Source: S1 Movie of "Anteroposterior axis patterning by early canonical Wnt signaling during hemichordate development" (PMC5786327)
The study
The authors raise or lower Wnt signalling in early embryos of the direct-developing acorn worm Saccoglossus kowalevskii, using drugs, mRNA or siRNA injection and embryo cutting, and test what the pathway does along the anteroposterior axis. The normal body has three regions from front to back: proboscis (prosome), collar (mesosome) and trunk (metasome).

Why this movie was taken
It is part of the experiments that reduce Wnt activity. The embryo was injected with capped mRNA for sfrp1/5, a secreted protein that binds Wnt ligands and Frizzled receptors and blocks signalling. It is filmed at three days of development. A separate movie (S2) shows a stage-matched control. This is a single view in visible light with no fluorescent marker described; colours report no gene expression. There are no labels, clock or scale bar; frame interval, playback speed and scale are not given. The frames do not mark which body part is which.

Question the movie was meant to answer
What do the body shape and the relative sizes of the body regions look like in a three-day embryo overexpressing sfrp1/5?

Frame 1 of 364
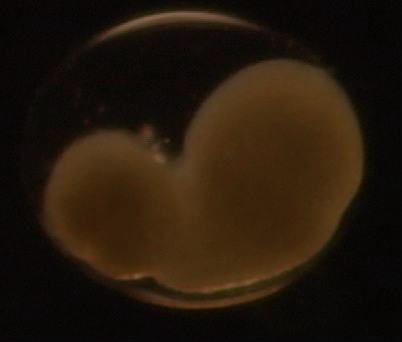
The embryo is a three-day *Saccoglossus kowalevskii*, a direct developer that builds the adult plan of proboscis, collar and trunk without a feeding larva, living on egg yolk, which probably makes the tissue so opaque here. It is still inside its egg envelope, the thin curved boundary around it. In this and many other animals, Wnt ligands act through Frizzled receptors and β-catenin to promote posterior fates, while secreted antagonists such as Sfrp1/5 protect the anterior. Flooding the embryo with Sfrp1/5 should sequester ligand, so anterior territory would be expected to enlarge at the expense of posterior territory.

The embryo has already formed an axis with at least two divisions: a large, smooth, rounded lobe and a clearly smaller one, folded toward each other across a deep cleft. In the stage-matched control a smooth, round proboscis meets a longer, ringed collar and trunk at a sharp neck, and takes up about two-fifths of the projected body. The large smooth lobe here is therefore probably the proboscis, yet it fills about two-thirds of the outline, with collar and trunk squeezed into the small lobe. Lowered Wnt signalling has not prevented regional subdivision, but has apparently shifted the proportions, although foreshortening could exaggerate the difference and no sharply bounded collar is visible. Small particles near the cleft could later reveal ciliary flow.

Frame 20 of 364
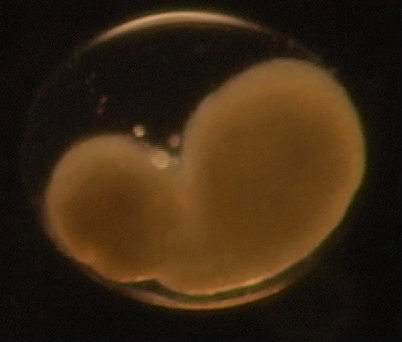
The embryo's surface cilia are probably driving the fluid in its egg envelope, since the loose particles at the cleft follow a coherent loop rather than jittering. Particles touching the smaller lobe travel out of the cleft along its surface, and a larger one emerges from the cleft and follows the same path. Particles farther out move across toward the larger lobe and sink back into the cleft. Individual cilia are not resolved, and rotation of the embryo could add to the flow. Embryos of this species normally become ciliated, so strong Sfrp1/5 exposure has probably not prevented a working ciliated epidermis.

The larger lobe changes contour slightly: its cleft-facing shoulder flattens while the indentation on its opposite flank softens. Slow rotation would explain this, as would tissue contraction; the interval is too short to choose. The two-lobed proportions otherwise hold, and the overall brightening is exposure, not tissue change.

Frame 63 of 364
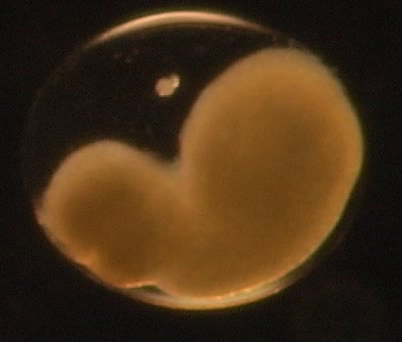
Flow in the envelope continues, which supports working cilia on the epidermis. The two largest loose bodies, probably shed cells or yolky debris, lift off the smaller lobe and climb at a fairly steady pace into the open fluid. They turn around each other in the same sense as the circulation, as expected of bodies carried by a rotating current, and may merely overlap at the end. Finer particles meanwhile curve back toward the cleft, so the loop has inner and outer paths.

The embryo also shifts slowly as a whole: the larger lobe rises toward the envelope while the smaller one drops and presses outward. A small tilt, probably driven by the same cilia, fits best, though slight unbending is possible. The larger lobe's flattened shoulder rounds out again, favouring reversible rolling or contraction over growth. A pale fringe at the smaller lobe's outer edge could be cilia or trapped debris. The unequal proportions persist.

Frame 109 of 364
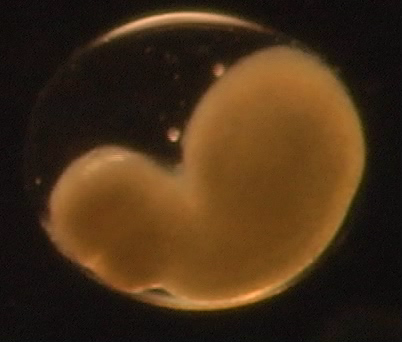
The epidermal cilia probably still drive the flow, and one set of them may now be showing itself. A pale fringe at the smaller lobe's free end shimmers from frame to frame, fluctuating well above background, while the larger lobe's rim hardly does. The stage-matched control carries a similar, stronger shimmering fringe around the hind part of its trunk, where this species forms its multiciliated swimming band, the telotroch (PMC4081662). The smaller lobe is therefore probably the trunk end and the larger one the proboscis; debris trapped against the envelope is a less likely explanation.

The two large bodies, lying over each other and looking like one, creep across the open fluid until they reach the larger lobe. There the bigger one fades out of view and the smaller stays at the shoulder. A third body then comes out of the cleft beside the larger lobe. It is only about six-tenths as wide as the bigger one and appears while a trace of that body still lingers at the shoulder, so it is probably not the same one. It leaves fast and slows as it gets clear. Fast flow against tissue and slow flow outside is what beating cilia would produce.

The embryo's crest beside the envelope catches light, probably from a small roll, and the unequal proportions persist.

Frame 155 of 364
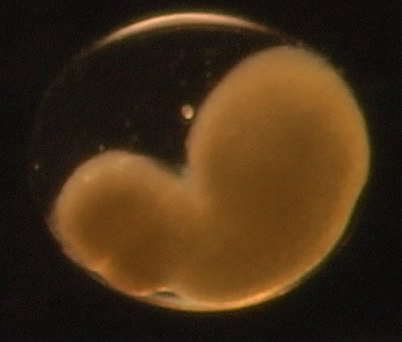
The embryo's epidermal cilia probably still stir the fluid, but the circulation now looks more three-dimensional than a single flat loop. The loose body that left the cleft climbs slowly away from it and closes in on the larger lobe, whereas in the first frames a body beside this lobe drifted down into the cleft. Flow beside this lobe is therefore not uniform; a downward stream may be a thin layer next to the cilia, or lie at another depth. The body left at the larger lobe's shoulder fades early on and is lost, probably carried behind the lobe or swept quickly along its surface. Fine particles hug the smaller lobe's crest, as expected if surface flow persists there, and the fringe at that lobe's free end keeps shimmering, as beating cilia would.

The embryo itself barely changes, turning by only about one degree. Its small sideways shift is shared by the envelope, so it is not active movement. Large and small lobes keep their proportions and fold, with no sign of growth or unbending, so the inequality looks like established anatomy rather than a passing contraction.

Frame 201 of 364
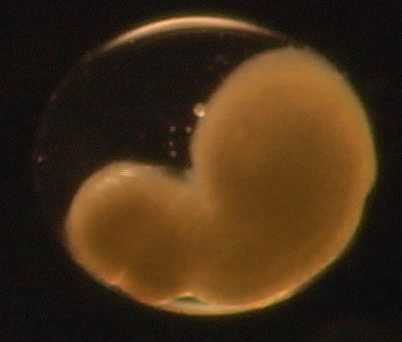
The whole embryo is slowly turning inside its envelope, by three to four degrees over this interval, probably pushed by its own cilia. Beyond the shift it shares with the envelope, the smaller lobe pulls inward and sinks, tissue along the underside slides toward the larger lobe, and the larger lobe's outer flank rises slightly. The cleft barely opens or closes, so slow rolling fits better than bending, though weak contraction could add to it: this species already has muscle filaments in the proboscis cavity lining before three days (PMC4081662). The dent in that flank sharpens again.

The crease and the fluid-filled gap on the underside travel with the tissue, and the gap widens. They lie on the convex side, where bending should stretch tissue, so they may be true body grooves. In the control a short collar ring sits directly behind the proboscis neck; the segment between gap and crease has the same position, so it may be a reduced collar. One view cannot prove this.

The loose body reaches the larger lobe and stays there, perhaps snagged on mucus or cilia or held in slack flow. Fine particles rise from the cleft beside it, so fluid next to this part of the lobe is moving away from the cleft.

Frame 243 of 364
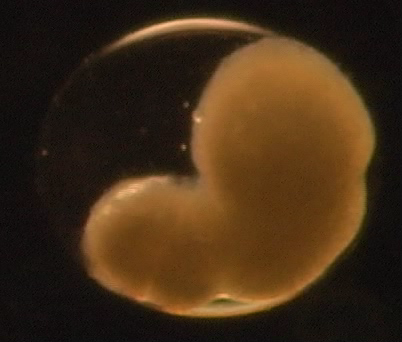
The whole embryo keeps turning inside its envelope, faster in the second half of the interval, probably pushed by epidermal cilia. The envelope stays almost still while the smaller lobe sinks and moves inward, the underside slides toward the larger lobe, the outer flank rises and the larger lobe's tip swings over toward the open fluid. That shared rotation explains the motion better than muscle-driven bending, although the parts do not shift equally, so a small roll or flexion may contribute.

The crease and gap on the underside keep their spacing as they travel, which strengthens the case for true grooves bounding a short segment. The outer-flank dent also rises with the tissue and deepens, so it is more likely anatomy rolling into profile than the contraction I considered earlier. No shimmering fringe stands at the dent, unlike the smaller lobe's free end, so it is probably not the swimming band; it could be a regional boundary or simply a fold in the enlarged lobe.

The loose body moves slightly with the larger lobe, favouring attachment. Two fine particles nearby almost hover, so local flow is weak.

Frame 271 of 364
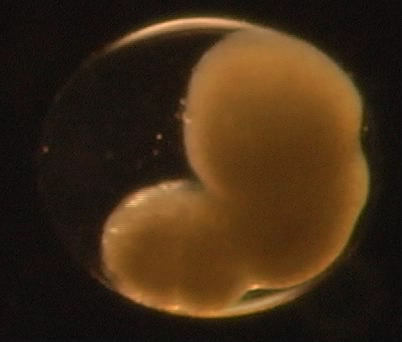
The embryo keeps rolling inside its nearly stationary envelope, probably pushed by epidermal cilia: the smaller lobe pulls inward, the underside slides toward the larger lobe, and the outer-flank dent rises as the larger lobe's tip swings toward the open fluid. The crease and gap on the underside keep roughly their spacing. The dent deepens, and a particle appears in the space outside it, so it is probably a real groove. The tissue between dent and gap is therefore another candidate middle region, and my crease-to-gap collar is less secure.

Flow looks layered. One fine particle meets the larger lobe and vanishes, perhaps swept quickly into the cleft, while another leaves the cleft fast, then slows as it climbs through open fluid with a second trailing. Fast surface flow with slower return outside would explain both. A third drifts in and settles beside the two bodies already held at the larger lobe, suggesting a stagnation point or sticky mucus there. The lobes remain clearly unequal.

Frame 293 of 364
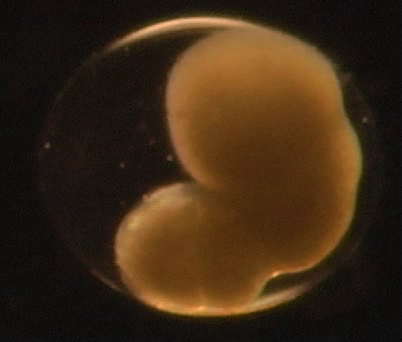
Beating cilia are probably still turning the embryo in its nearly stationary envelope, faster late in this interval. The smaller lobe moves inward, the larger lobe's tip swings further over the open fluid, and the outer-flank dent rises. The gap on the underside deepens as its tissue travels round, while its spacing from the crease stays similar. Rotation explains these linked movements best, with possible slight flexion.

The bodies held at the larger lobe nearly keep their place as its edge sweeps past them, then fade against its face. This weakens my earlier case for firm attachment, although rolling could also carry attached bodies onto that face.

A bright particle creeps to the larger lobe and vanishes there. Soon one appears just above the cleft and moves outward. If it is the same particle, ciliary flow carried it quickly down the surface. Another rises from the smaller lobe, slows and curves back inward, supporting recirculation. The lobes remain unequal, with no sign of growth.

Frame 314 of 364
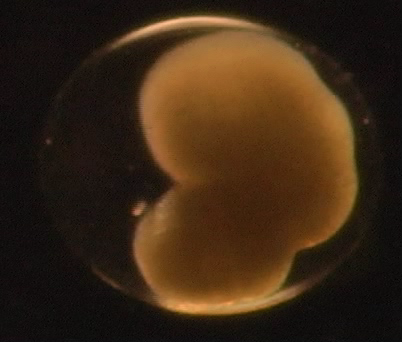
The embryo keeps turning steadily in its envelope, probably driven by its cilia: the underside slides toward the larger lobe, the outer-flank dent rises and the larger lobe's tip advances into open fluid. Particles apparently stuck to the envelope barely move, so it is not carrying the embryo round. The inner end of the cleft shifts outward instead of swinging fully with the rest, so out-of-plane roll or some flexion must add to the turning.

The underside gap opens into a clear notch, now more nearly opposite the cleft, giving the body a waist. The nearby crease fades from view, as a shallow groove would when it rolls out of profile, so its loss does not count against a short collar-like segment there; the bulge between notch and dent remains another candidate. The smaller lobe now looks broader, so my earlier size contrast was partly view-dependent.

A particle again creeps to the larger lobe and vanishes there. A clump on the smaller lobe's crest then juts into the fluid, perhaps the bodies lost earlier, carried through the cleft.

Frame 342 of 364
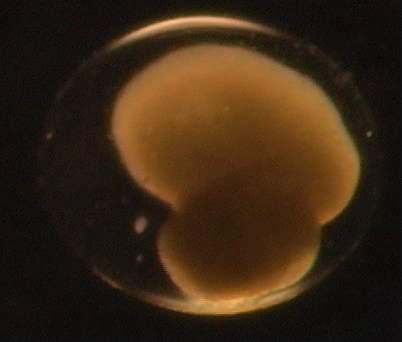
The embryo keeps rolling inside its envelope, and the counter-flow now visible around it is what cilia-driven turning would produce. The larger lobe's tip swings farther over the open fluid, the underside notch rises and the smaller lobe slides inward. Meanwhile, particles on both sides, close to the envelope, creep the opposite way at unequal speeds, while debris beside the larger lobe's outer flank stays put. I took such particles as stuck to the envelope; at least these probably drift in fluid that cilia push backward. The stage-matched control also rolls in its envelope, about its long axis, so this movement is normal for the stage and does not need Sfrp1/5.

The clump is not firmly attached: the smaller lobe's crest withdraws and leaves it drifting slowly behind.

The cleft and notch now face each other across a neck, probably parts of one encircling groove like the control's proboscis neck. The outer-flank dent smooths away and the bulge below it merges with the larger lobe, weakening my case for a separate middle region there. The body now resembles a broad cap, probably an enlarged proboscis, over a smaller rounded end, as low Wnt predicts, but foreshortening limits any measure of proportions in this view.

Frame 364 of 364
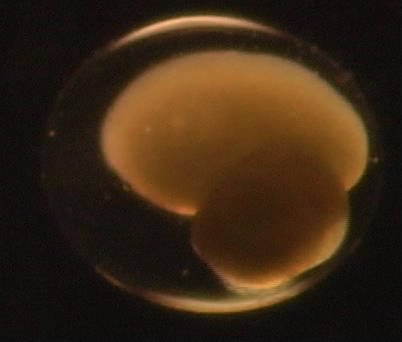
The embryo keeps turning inside its envelope, probably pushed by epidermal cilia. The smaller lobe swings inward and lifts off the envelope, opening a fluid gap, and the notch rises while the larger lobe's tip advances. A particle between the larger lobe and the envelope sinks as tissue beside it rises, as counter-flow would produce. On the other side, the clump that had been drifting slowly behind suddenly moves about three times faster, reaches the smaller lobe's edge within a few frames and disappears there, as if caught in fast ciliary flow at the surface; a smaller particle trails after.

The larger lobe now forms a smooth, broad dome with no visible middle groove. The dark, rounded zone reaching into it is probably the smaller lobe overlapping it in depth, so the protruding part underestimates the smaller lobe. Its tip shimmers rapidly, well above the larger lobe's rim. That free end was also the fringed one earlier, and matches the ciliated hind trunk of the control, so it is probably the ciliary band, though the bright envelope behind it adds glitter.

An enlarged proboscis over a reduced posterior fits Sfrp1/5 blocking Wnt. The control confirms that the earlier side view has altered proportions, but this end-on view cannot measure them and a distinct collar remains uncertain.

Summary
This three-day embryo, still inside its egg envelope, has two unequal, opaque lobes folded across a deep cleft. Sfrp1/5 is a secreted Wnt antagonist; excess protein should bind ligands and receptors and favour anterior over posterior fates. No molecular step is visible, and the movie shows the resulting anatomy rather than the patterning itself.

From frames 1 to 109, loose particles circulate around the cleft, and a body leaves it fast and then slows (103–109), so epidermal cilia probably drive the flow. A fringe at the smaller lobe's free end shimmers throughout the quiet frames. By frame 155 the circulation looks three-dimensional. The embryo tilts slightly from frame 20, turns by only about ten degrees up to frame 201, then clearly faster, within a nearly stationary envelope, while some particles drift the opposite way. Cilia-driven rolling explains this best, though slight flexion may contribute; the control rolls too, completing a turn about its long axis in about 455 frames. Rolling brings an outer-flank dent into profile (243–314) and opens an underside notch (293–364). By frame 364 the larger lobe forms a broad dome partly overlapping the smaller one. No growth is evident; changing proportions come mainly from changing view. Frame interval is unknown, so no rates in real time can be given.

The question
The movie, read beside its control, largely answers. The embryo is strongly two-lobed: a large, smooth, rounded lobe, probably proboscis, joined at a neck to a clearly smaller lobe, probably trunk with perhaps some collar. Two features support that assignment: the control's smooth round proboscis meets the rest of the body at the same kind of neck, and the shimmering fringe sits on the smaller lobe's free end, as the control's ciliary band sits on its hind trunk. In side view (frames 1–109) the larger lobe fills about two-thirds of the projected body, whereas the control's proboscis fills about two-fifths, with distinct rings behind it. This fits an enlarged anterior and a reduced posterior under low Wnt. No distinct collar can be confirmed here: a short segment behind the neck (to frame 293) is one candidate, and the dent and bulge seen in 243–314 merge into the larger lobe as the embryo turns. The limits are one embryo each, projected areas only, and inferred identities; in frame 364 overlap understates the smaller lobe.

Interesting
First, the embryo probably keeps working cilia, including a posterior ciliary band, despite Sfrp1/5 excess: a fringe shimmers on the smaller lobe, particles move fast near tissue, and counter-drift accompanies turning. In this species the multiciliated telotroch normally rings the hind end (PMC4081662). Reduced Wnt has therefore perhaps shrunk the posterior without abolishing its ciliated identity. I am fairly confident of cilia, less so that they form a complete band, since the fringe looks weaker than the control's. High-speed imaging and acetylated-tubulin staining in both embryos would test it.

Second, the outer-flank dent (frames 243–314) moves with the tissue, so it is probably real relief. It shows no shimmering fringe, which argues against a ciliary band; it could be a regional boundary or a fold in an oversized proboscis squeezed into the envelope. Imaging from several angles with regional marker in situs would distinguish these and show how much collar remains.

Third, bodies linger beside the larger lobe (201–271), then fade from view as its edge moves past (293). Sticky mucus or a flow stagnation point could hold them; confidence is low. Added inert beads and mucus staining would separate these.

